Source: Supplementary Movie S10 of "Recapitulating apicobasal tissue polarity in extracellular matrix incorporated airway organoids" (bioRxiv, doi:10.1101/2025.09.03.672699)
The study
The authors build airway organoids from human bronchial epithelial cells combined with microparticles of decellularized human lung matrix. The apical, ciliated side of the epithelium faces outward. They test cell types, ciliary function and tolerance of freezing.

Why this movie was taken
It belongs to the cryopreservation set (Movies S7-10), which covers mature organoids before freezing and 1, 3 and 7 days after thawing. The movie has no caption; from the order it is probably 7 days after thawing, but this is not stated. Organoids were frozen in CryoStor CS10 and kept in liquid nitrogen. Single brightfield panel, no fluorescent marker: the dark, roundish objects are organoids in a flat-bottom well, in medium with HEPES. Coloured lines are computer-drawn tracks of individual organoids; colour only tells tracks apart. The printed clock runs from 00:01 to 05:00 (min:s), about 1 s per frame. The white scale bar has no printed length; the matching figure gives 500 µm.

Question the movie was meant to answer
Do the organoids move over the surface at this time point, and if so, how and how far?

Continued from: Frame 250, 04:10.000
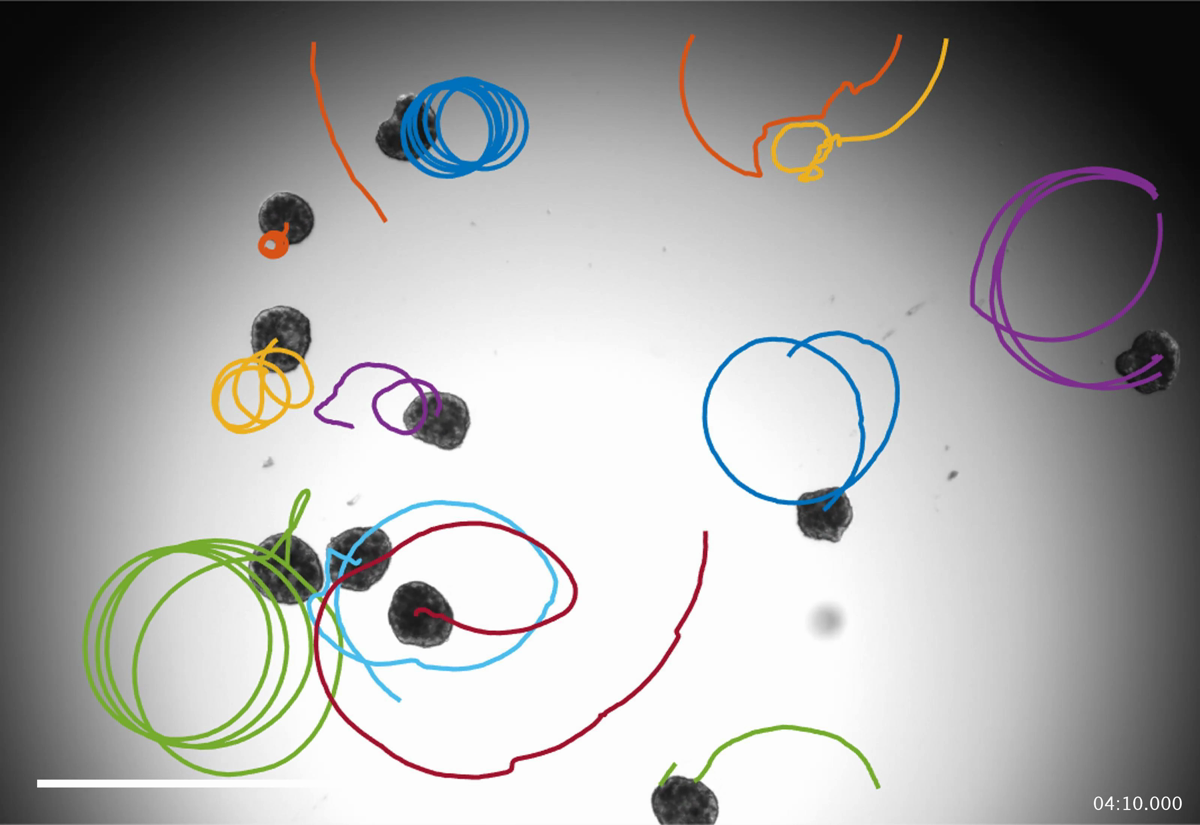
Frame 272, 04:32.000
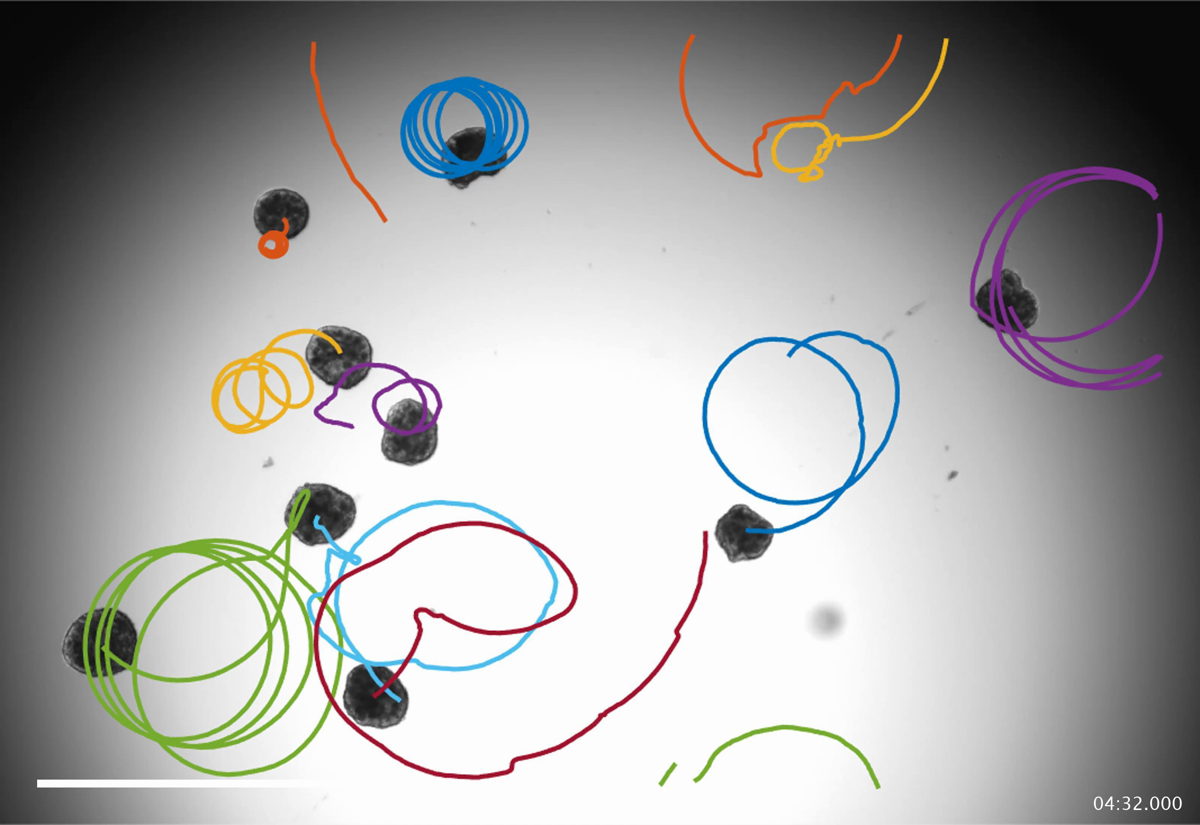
The largest organoid has broken free of the collision and swims clockwise again at close to its usual pace, so contact blocked and redirected its thrust without damaging the motor. It circles back across its old laps on a displaced orbit, showing that any mucus link gave way and that its turning bias survived the anticlockwise pivot.

Its former partner swims on at about 4 µm/s, near its pace just before the collision, so its motor also seems unharmed. The organoid from the lower edge pivots sharply anticlockwise, against its habit, while the fixed speck still lies beneath it, then moves off steadily at full pace once clear. A floor snag is the simplest explanation, though flow from the neighbour may have added torque.

The organoid right of centre now swings outside its first lap after cutting inside it, so its orbit wanders. The redirected organoid and its former neighbour converge again, both turning clockwise. The notched organoid completes roughly another half lap, and the lobed one keeps its clockwise course. The organoid that came in from below drops out of the field along its own anticlockwise arc.

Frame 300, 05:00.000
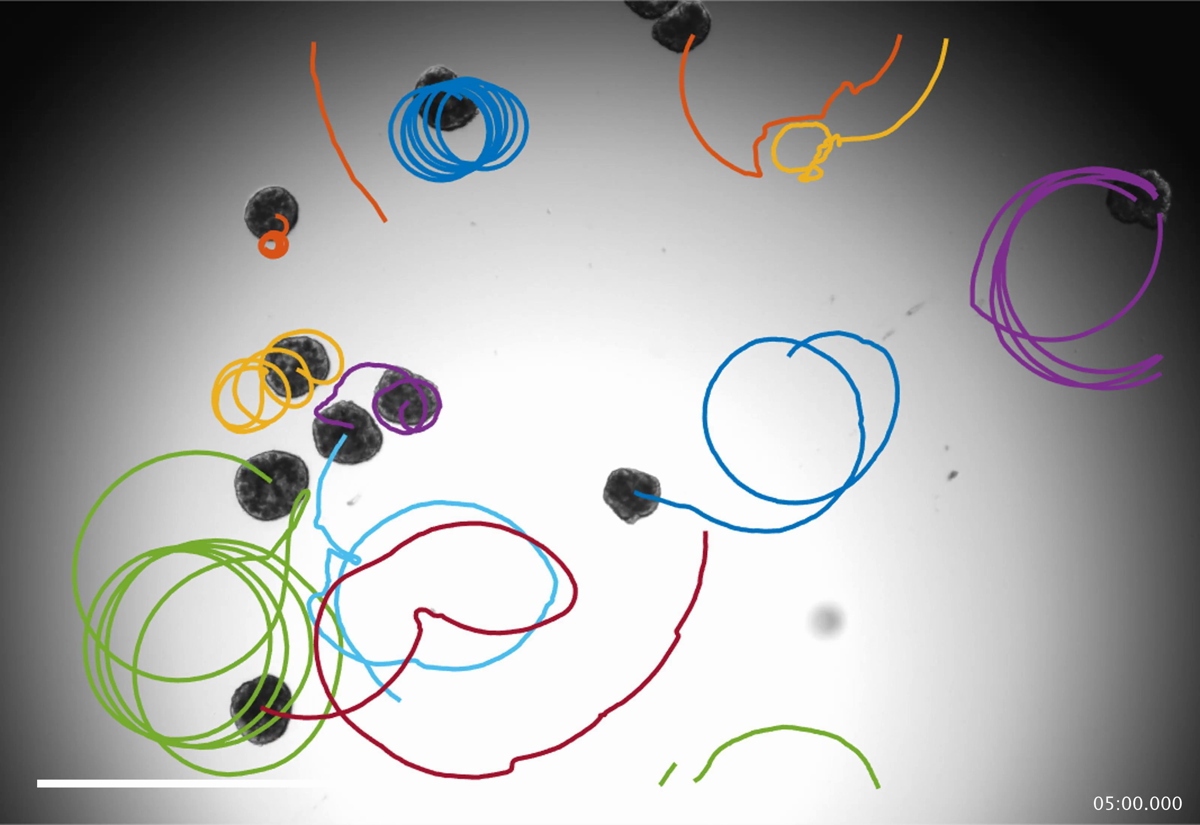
Five minutes in, most organoids still propel themselves and recover after encounters, so the movie shows sustained motility, most likely ciliary. The largest sweeps nearly another half circle clockwise at about its usual pace, on a displaced orbit, and nears its old collision partner. That partner advances steadily and bends clockwise, coming within a sliver of the redirected organoid's former neighbour. The redirected organoid, with bodies on two sides, slows by about a third and tightens its clockwise turn, as flow in narrow gaps might cause. The organoid from the lower edge also turns clockwise again, favouring a passing deflection.

Two touching organoids re-enter from the upper edge, probably the departed pair. They return where continuing their anticlockwise loop would bring them, suggesting lasting contact.

The organoid right of centre runs straighter and somewhat faster, which weakens my idea that thrust and torque scale together. The notched and lobed organoids keep circling clockwise; the notched one's laps now take about 39 s, against 45 s at first, so its drive is not failing. The smallest barely advances, hooking anticlockwise. Freezing has probably spared enough cilia for movement, but without a pre-freeze comparison here, full recovery remains unproven.

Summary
Each organoid is a ball of bronchial epithelium built around lung matrix, and the background places its ciliated face outward. Beating cilia, not resolved here, probably push and turn the body. From 00:01 to 00:47 the largest and notched organoids each closed a clockwise circle. The notch turned once per lap, so thrust and torque seem fixed to the body. The largest kept laps of about 50 s until it was obstructed, while the notched one circled to the end, its laps shortening from about 45 to 39 s. Others traced tiny loops, broad arcs or irregular paths, some anticlockwise. Encounters perturbed swimming without ending it, and slower swimmers changed pace when the largest passed within half a body width (01:57, 03:03). Two organoids met at about 02:20, stayed together and left the field by 04:10; a touching pair at 05:00 is probably the same. The largest was nearly stopped by a collision between 03:30 and 04:00, then recovered by 04:10. Other stalls lasted up to about 17 s, and two sharp turns fell beside specks fixed on the floor (00:35, 04:10). Only the smallest slowed lastingly, from about 02:30. Motility therefore persisted for five minutes.

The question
Yes, the organoids move, mostly along curved or looping paths, each with its own speed and radius. Taking the bar as 500 µm, they are about 80 to 110 µm across and swim at roughly 1 to 18 µm/s. The largest circles two and a half to three body diameters wide, travelling nearly 5 mm but ending about two diameters from its start. The notched organoid and the smallest each end less than one diameter away. The notched and lobed bodies glide while turning in plane, without evident rolling. The movie answers how and how far clearly, but only partly supports ciliary recovery, since cilia are not seen. In single fields of the set's other movies, typical speeds are about 4.5 µm/s in the first, then 1 and 2, against 5 here. If the order is pre-freeze, then days 1, 3 and 7, motility dipped after thawing and returned, but the time points are unconfirmed and the organoids few.

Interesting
First, turning direction differs between bodies: about eight tracked organoids mainly turn clockwise and four anticlockwise, though some re-entering identities are uncertain. Mixed handedness is certain; a clockwise bias is not, and the set's other movies also mix both senses. Cilia layout or shape could set it. Many organoids could be scored, then their cilia mapped by live tubulin labelling and high-speed imaging.

Second, a touching pair slides, pivots, then travels together (02:30 to 03:30), the slower partner moving about four times faster than alone. Mucus or opposed ciliary flows might hold it; lasting contact is clear, but its cause is a guess. Mucin staining, mucolytic treatment and tracer beads could separate these.

Third, circular orbits drift, in opposite directions for the largest and notched organoids before the main collision (01:07, 02:30). Other human airway spheroids also move in progressing loops [PMC12467051]. Opposite drifts argue against shared flow and suggest slightly uneven thrust or floor drag. I am confident of the drift, not the cause. Changing floor coating or tilt, while tracking body orientation and ciliary flow, would test it.

